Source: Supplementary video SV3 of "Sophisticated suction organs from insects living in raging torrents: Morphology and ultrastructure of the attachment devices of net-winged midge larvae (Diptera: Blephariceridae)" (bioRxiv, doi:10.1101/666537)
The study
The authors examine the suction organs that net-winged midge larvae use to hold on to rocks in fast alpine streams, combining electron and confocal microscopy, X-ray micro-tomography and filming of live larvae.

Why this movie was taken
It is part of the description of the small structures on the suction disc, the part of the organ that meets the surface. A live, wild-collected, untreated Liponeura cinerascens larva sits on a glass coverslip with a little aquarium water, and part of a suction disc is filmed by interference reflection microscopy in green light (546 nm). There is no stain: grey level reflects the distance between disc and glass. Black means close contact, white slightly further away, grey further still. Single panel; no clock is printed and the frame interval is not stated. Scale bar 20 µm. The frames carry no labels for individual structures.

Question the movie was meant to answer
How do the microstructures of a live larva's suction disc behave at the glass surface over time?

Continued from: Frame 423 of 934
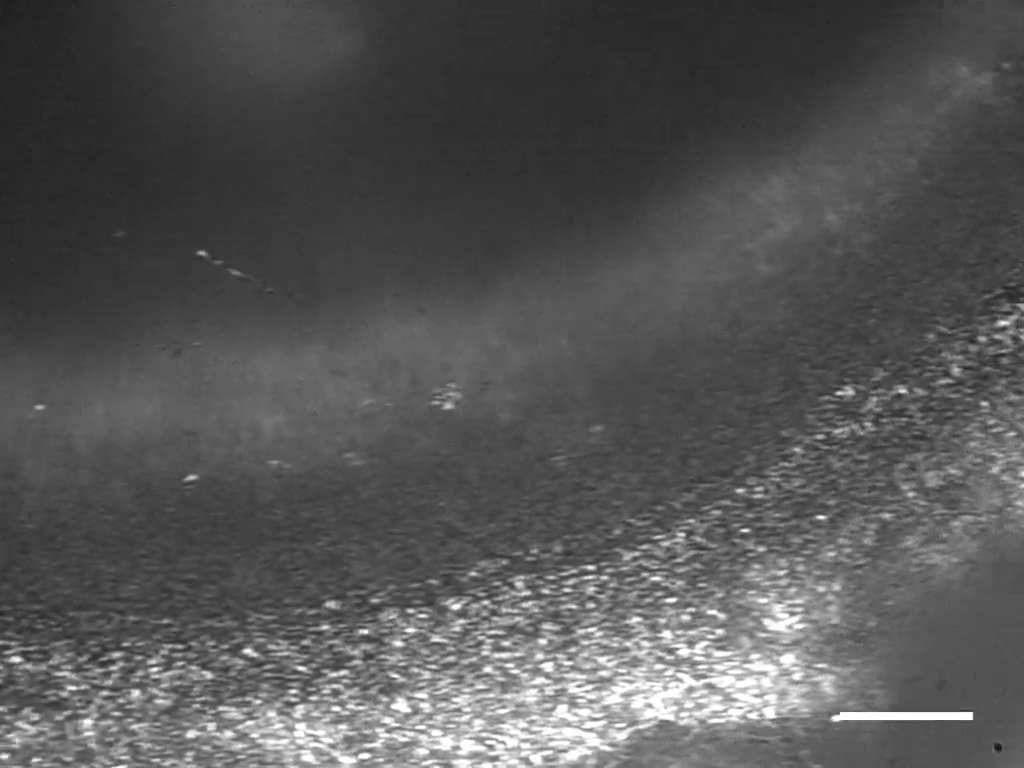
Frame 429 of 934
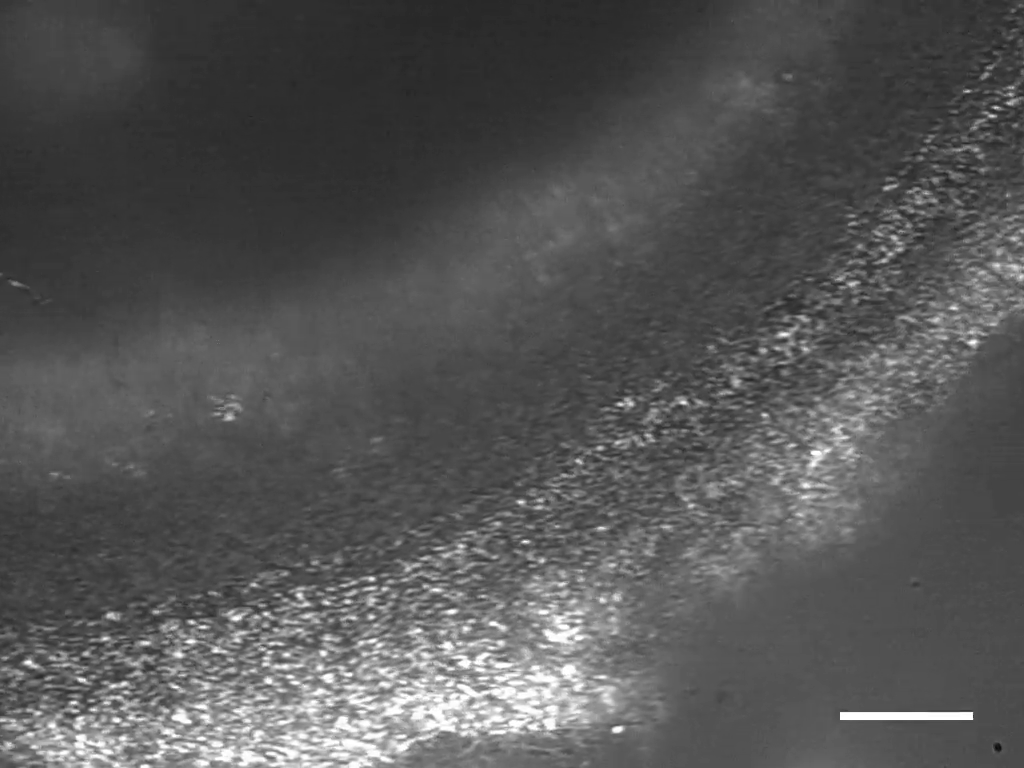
The disc stays held to the glass while the preparation is carried another 33 µm, slowing only slightly by the end. Particles beneath the disc, the bright contact cluster near the margin, the hazy central patch and a small mark outside the rim all travel together, so no slip, crawling or peeling is evident.

The newly exposed cuticle shows the thinned belt continuing as two tracks: an inner row of distinct microtrichia and a brighter outer track, with a darker, sparser lane between. In a related larva, microtrichia near the sealing rim and a fringe layer outside the seal both come close to glass (PMC8565926), so the outer track may be fringe and the inner row part of the disc proper, though nothing here is labelled. Since white means a small gap, the outer track probably comes back near the glass here after lifting in the sector just before it. The margin therefore seems to undulate around the disc, as a thin, flexible fringe might when loosely pressed.

The grey area I thought might be a notch now runs broadly along the margin, which favours open water outside the disc, although the step beside the bright cluster could still be an indentation.

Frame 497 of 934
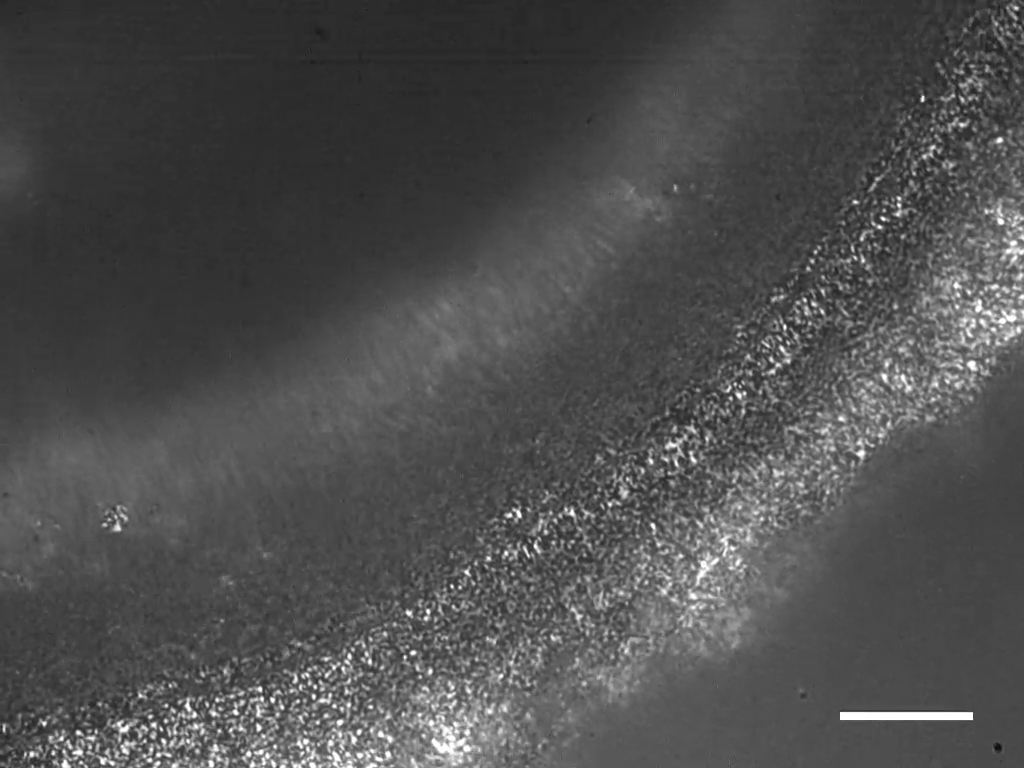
The disc keeps a steady hold, and this side of it stays quiet during a long rest. The preparation first moves about 17 µm sideways, rests through most of the interval, then moves about 16 µm in a roughly perpendicular direction. Microtrichia, particles beneath the disc and the mark outside the margin travel together, so stage movement still fits. At rest the spines are compact specks, so their earlier streaking was motion blur.

During the rest, the inner row of microtrichia and the brightest outer contacts keep their arrangement; only the bright cluster near the margin and the hazy edge change texture faintly, mostly at the start, with no net advance or retreat. This does not show that the side is spared the flexing seen earlier. Those jolts came about every 64 frames, and on that schedule one would fall in each stage move, leaving the rest between two beats. It is nonetheless steadier than the flank was between its jolts, so its spines are probably pressed more firmly.

The sparser lane between the two tracks also persists, suggesting a stable contour. Faint radial streaks now show in the raised inner zone; they could be cuticular supports or out-of-focus microtrichia.

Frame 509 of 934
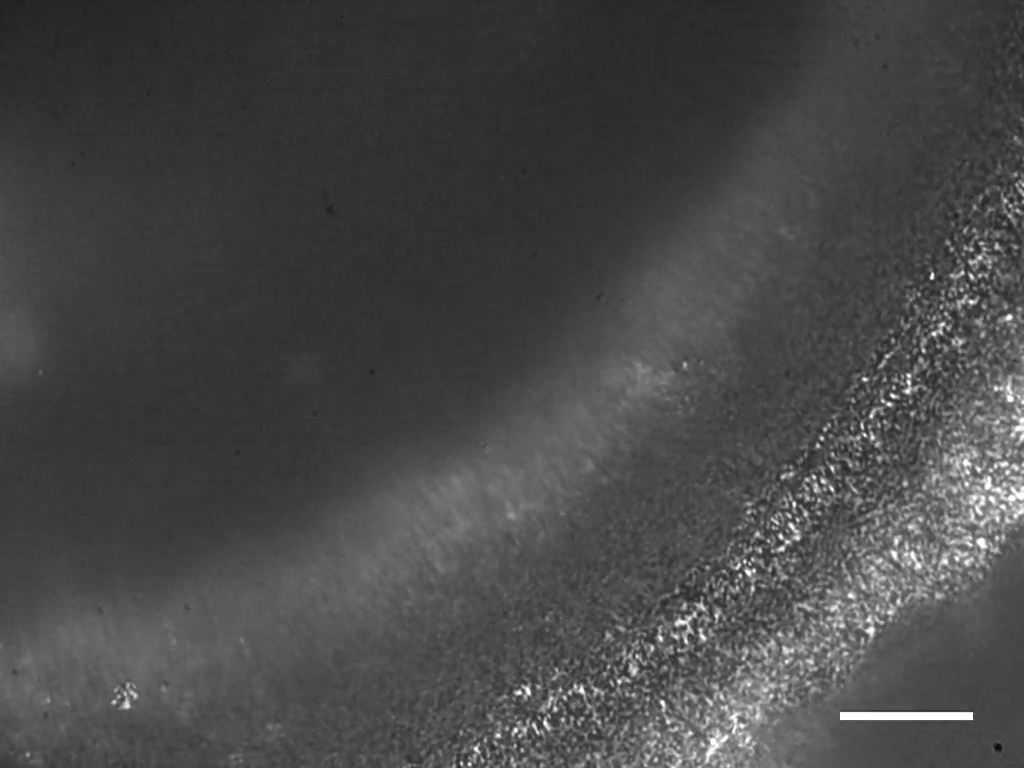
The disc keeps its hold while the preparation is carried about 27 µm at an even pace. Spines of the inner row, the streak of contacts on the outer track, the particle cluster beneath the raised zone and the mark outside the disc (until it leaves view) all move together, so stage movement again explains the shift. A stage carrying glass and larva together puts no deliberate shear on the grip, so the move does not test its strength. The sparser lane between the two tracks and the stepped outer edge also survive, which suggests a stable fit.

More of the raised interior is now exposed. The radially streaked haze forms a broad arc concentric with the contact band, bordering an almost featureless dark area. That regularity favours built-in structure over a passing deformation: probably internal radial beams, which stiffen the disc in a related larva (PMC8565926), or raised microtrichia seen out of focus. The darkness inside it probably reflects a deep water gap, where fine interference contrast is lost, and not close contact. No piston movement can be read from it.

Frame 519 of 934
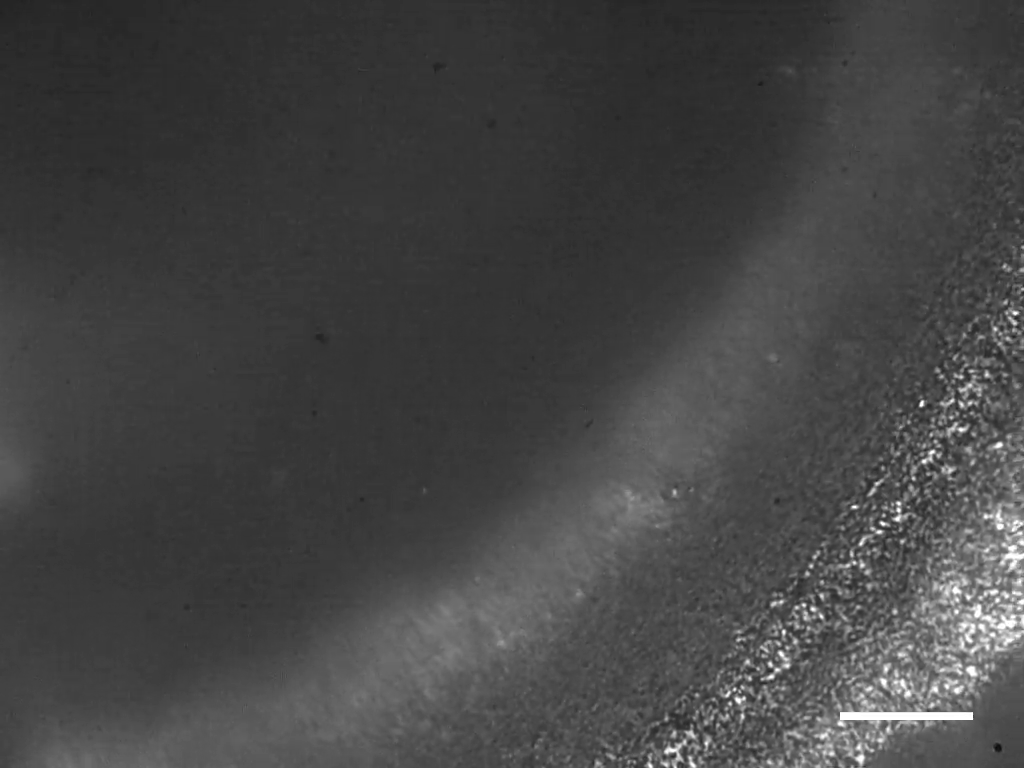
The disc stays held to the glass with no visible attachment, release or slip while the preparation is carried about 19 µm, slowing and turning slightly sideways at the end. Spines of the inner row, the radially streaked arc, particles under the raised interior and the hazy central patch keep their relative positions.

The streaked arc keeps its width and texture as it moves with the spines, which further supports built-in structure, though radial beams and raised microtrichia still cannot be told apart. In the newly exposed stretch it curves on around the dark zone but looks smoother, so its height or fine structure probably varies around the disc. Sharp particles across the dark zone probably rest on the glass beneath a water-filled gap, which is consistent with a raised interior. No piston movement is evident.

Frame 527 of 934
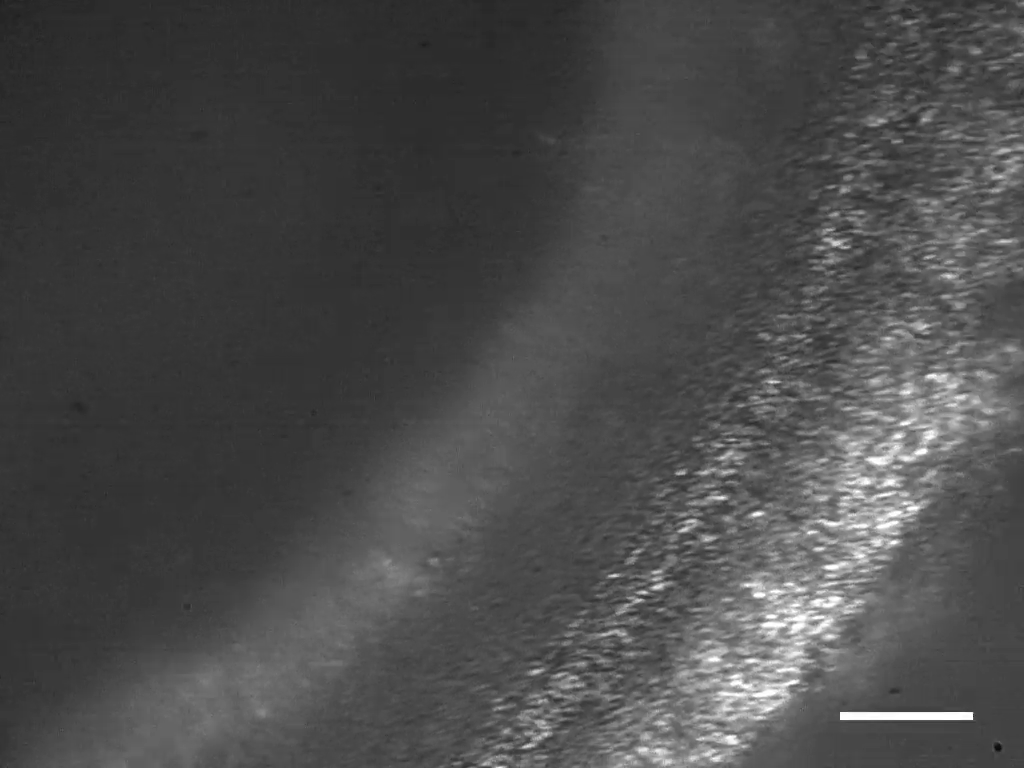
The disc stays held to the glass while the preparation is carried about 37 µm, faster in the second half and still moving at the end. Particles under the raised interior, the bright cluster on the streaked arc and the inner row of microtrichia travel together, so no slip or peeling is evident; the spines' sideways streaking is motion blur and hides any bending.

The newly exposed cuticle shows the contact band widening around the disc, with the sparser lane between inner row and rim becoming less distinct. The rim also breaks up into bays of smooth grey, which probably reflect an uneven margin lifting off the glass in places, though an indentation or notch is possible.

A faint haze follows the rim's outer side, probably cuticle hovering beyond the close contacts. My earlier reading of the grey along the rim as open water was therefore too simple: the bright edge may mark where close contact ends, not where the disc ends.

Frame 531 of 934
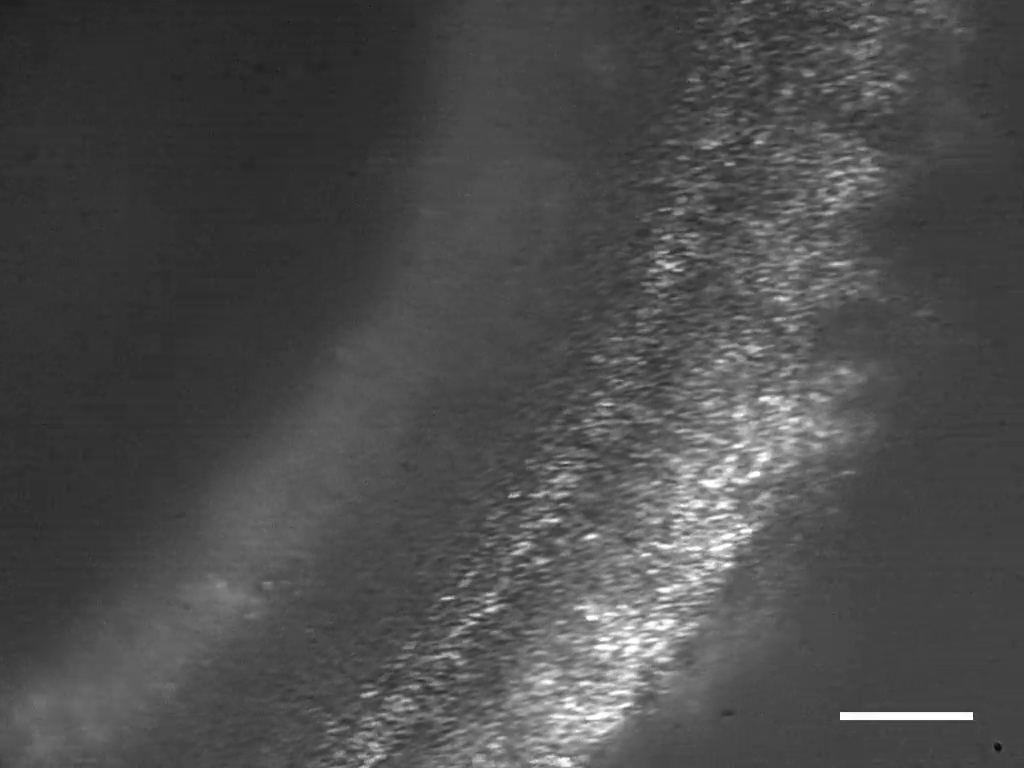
The disc keeps its hold while the preparation is carried about 25 µm at an even pace. Outer contacts, the inner row of microtrichia, the bright cluster on the streaked arc and a mark outside the disc all travel equally, so the cuticle has not visibly slipped or peeled. The spines are still motion-streaked, so fine bending cannot be judged.

The move uncovers the outer side of the bays. They indent only the outer part of the band, the clearest being roughly 10 µm across, while the contacts inward of them run on unbroken. A few faint specks lie just outside that bay, and haze borders the margin on either side. This weakens my suggestion of a notch, which should cut further inward, and favours a thin margin that lifts off the glass in local folds. The folded part is probably the outer fringe, which in a related larva lies outside the seal (PMC8565926). If so, the bays need not open a leak, though the images do not show where the seal runs.

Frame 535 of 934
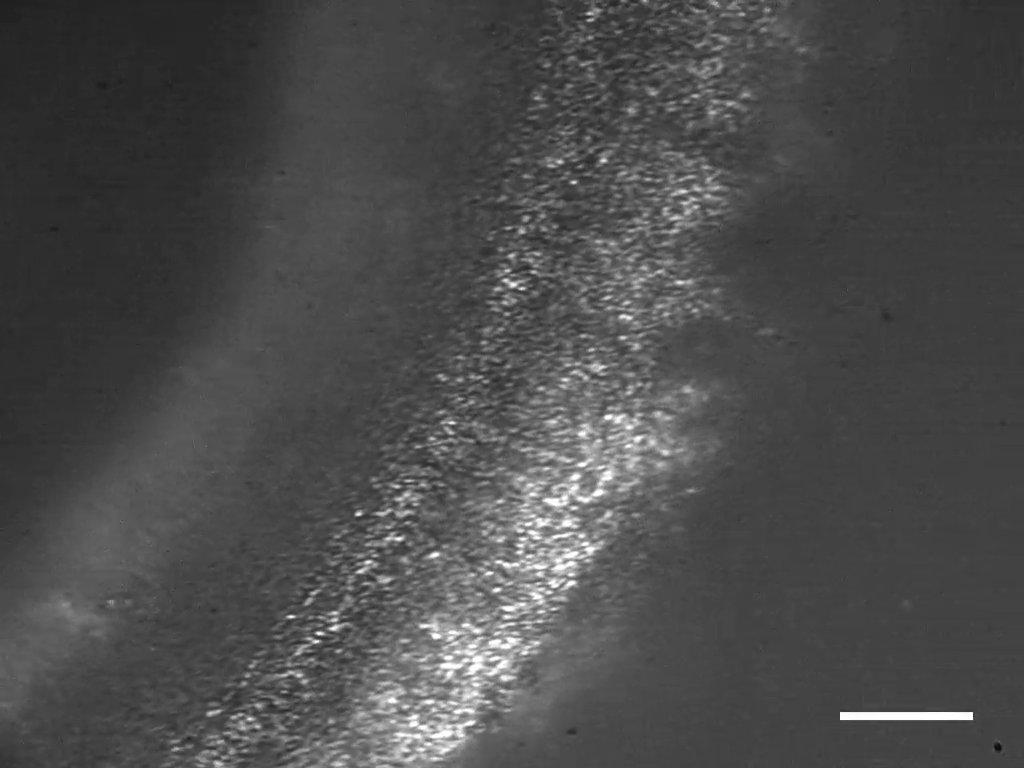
The disc keeps its grip, with no visible slip, peeling or new attachment, while the preparation is carried about 23 µm, nearly evenly and only just beginning to slow. Inner-row microtrichia, the bright cluster on the streaked arc, the bays and a mark outside the disc travel equally, so stage movement still explains the shift. The spines' sideways streaks shorten toward the end but remain, so they reflect motion blur and fine bending still cannot be judged.

The bays keep their outline and depth, and the faint specks outside the clearest one keep their place. The uneven margin is therefore a stable fit over this stretch, not a fold passing along the edge, though debris on the glass could also account for those specks. The newly exposed area shows the haze fading within roughly 10-15 µm of the contacts into even grey, probably where raised marginal cuticle ends or lies too far from the glass to detect.

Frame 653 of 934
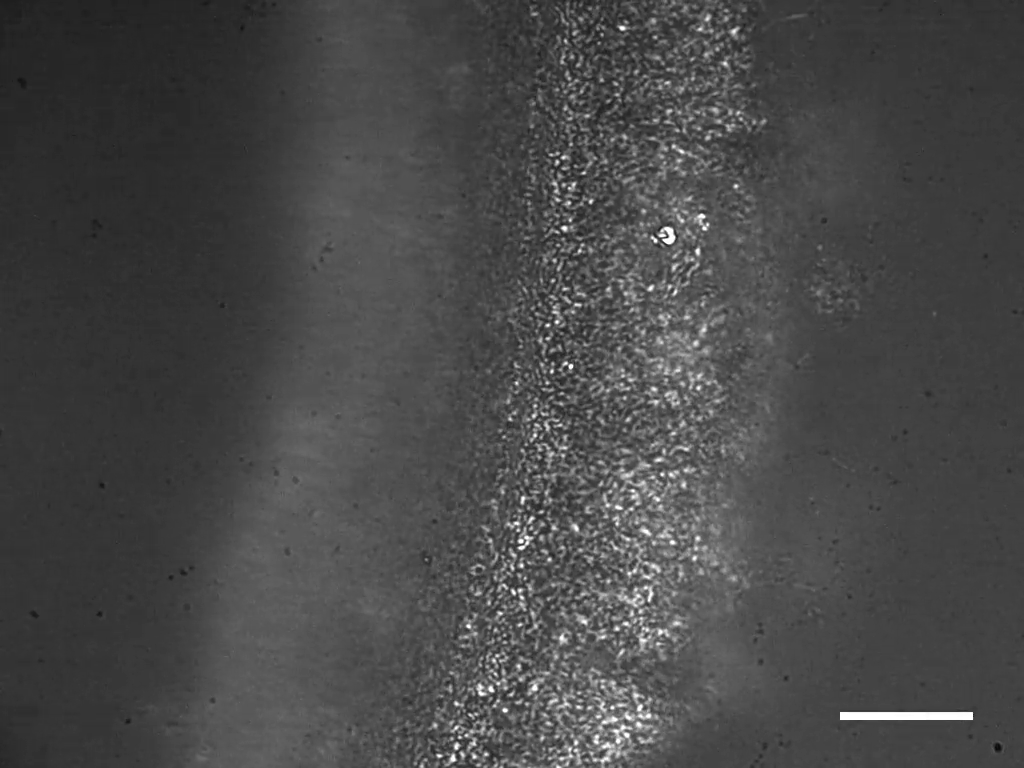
The disc stays pressed to the glass, with no visible slip or peeling, while the preparation shifts about 15 µm, rests, then travels tens of micrometres along the margin before resting again. During the first rest the bays keep their outline and the inner microtrichia their pattern, but near frame 560 the contacts on the spur beside the clearest bay abruptly rearrange. A row of specks just outside it brightens for some ten frames, and the inner border of the band flickers at the same moment. The thin margin therefore flexes toward and away from the glass on this side too. The timing is three beats of about 63 frames after the last flank jolt I could see, so one internal pulse probably reaches both sides, moving only loosely pressed cuticle.

The new sector has a continuous inner row of microtrichia and a wider, patchier outer belt, with haze beyond. A bright, ring-edged object sits within the outer belt, with sparser contacts and curved streaks beside it. It is probably debris trapped under the disc, propping cuticle up locally, while the inner row runs past undisturbed. If so, the spine bed tolerates grit by deforming around it, as natural rock would demand. The pattern holds through the second rest.

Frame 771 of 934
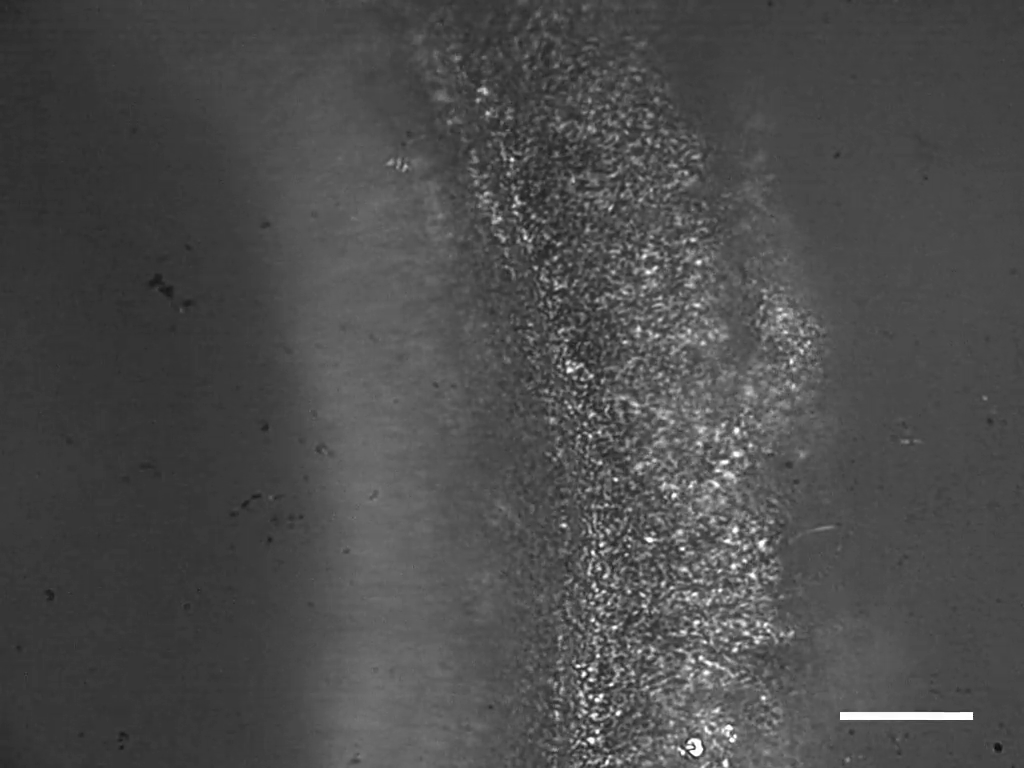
The disc stays attached through another rest and a further move of about 77 µm along the margin, with no visible peeling. The ring-edged object, inner microtrichia and a fine streak outside the disc travel equally, so stage movement again fits; motion streaks hide fine bending during the transit.

In the newly exposed sector, a patch of contacts lies outside a smooth grey bay. The margin thus seems to arch off the glass and touch down again further out, which supports local folding over a notch cut through the disc. The inner contacts also change, splitting into sparse rows with darker lanes between, probably because the cuticle varies in height.

The rhythm continues in both rests. Near frame 687 the inner border and parts of the outer belt rearrange while the ring-edged object holds still; near 750 the outer patch sharpens briefly and the sparse inner rows change too, while dense contacts between them and the bay's outline hold. Loosely pressed cuticle thus flexes on both edges of the band, once every 63 frames or so, without a spreading front. A heartbeat moving body fluid or a regular muscle contraction could drive it.

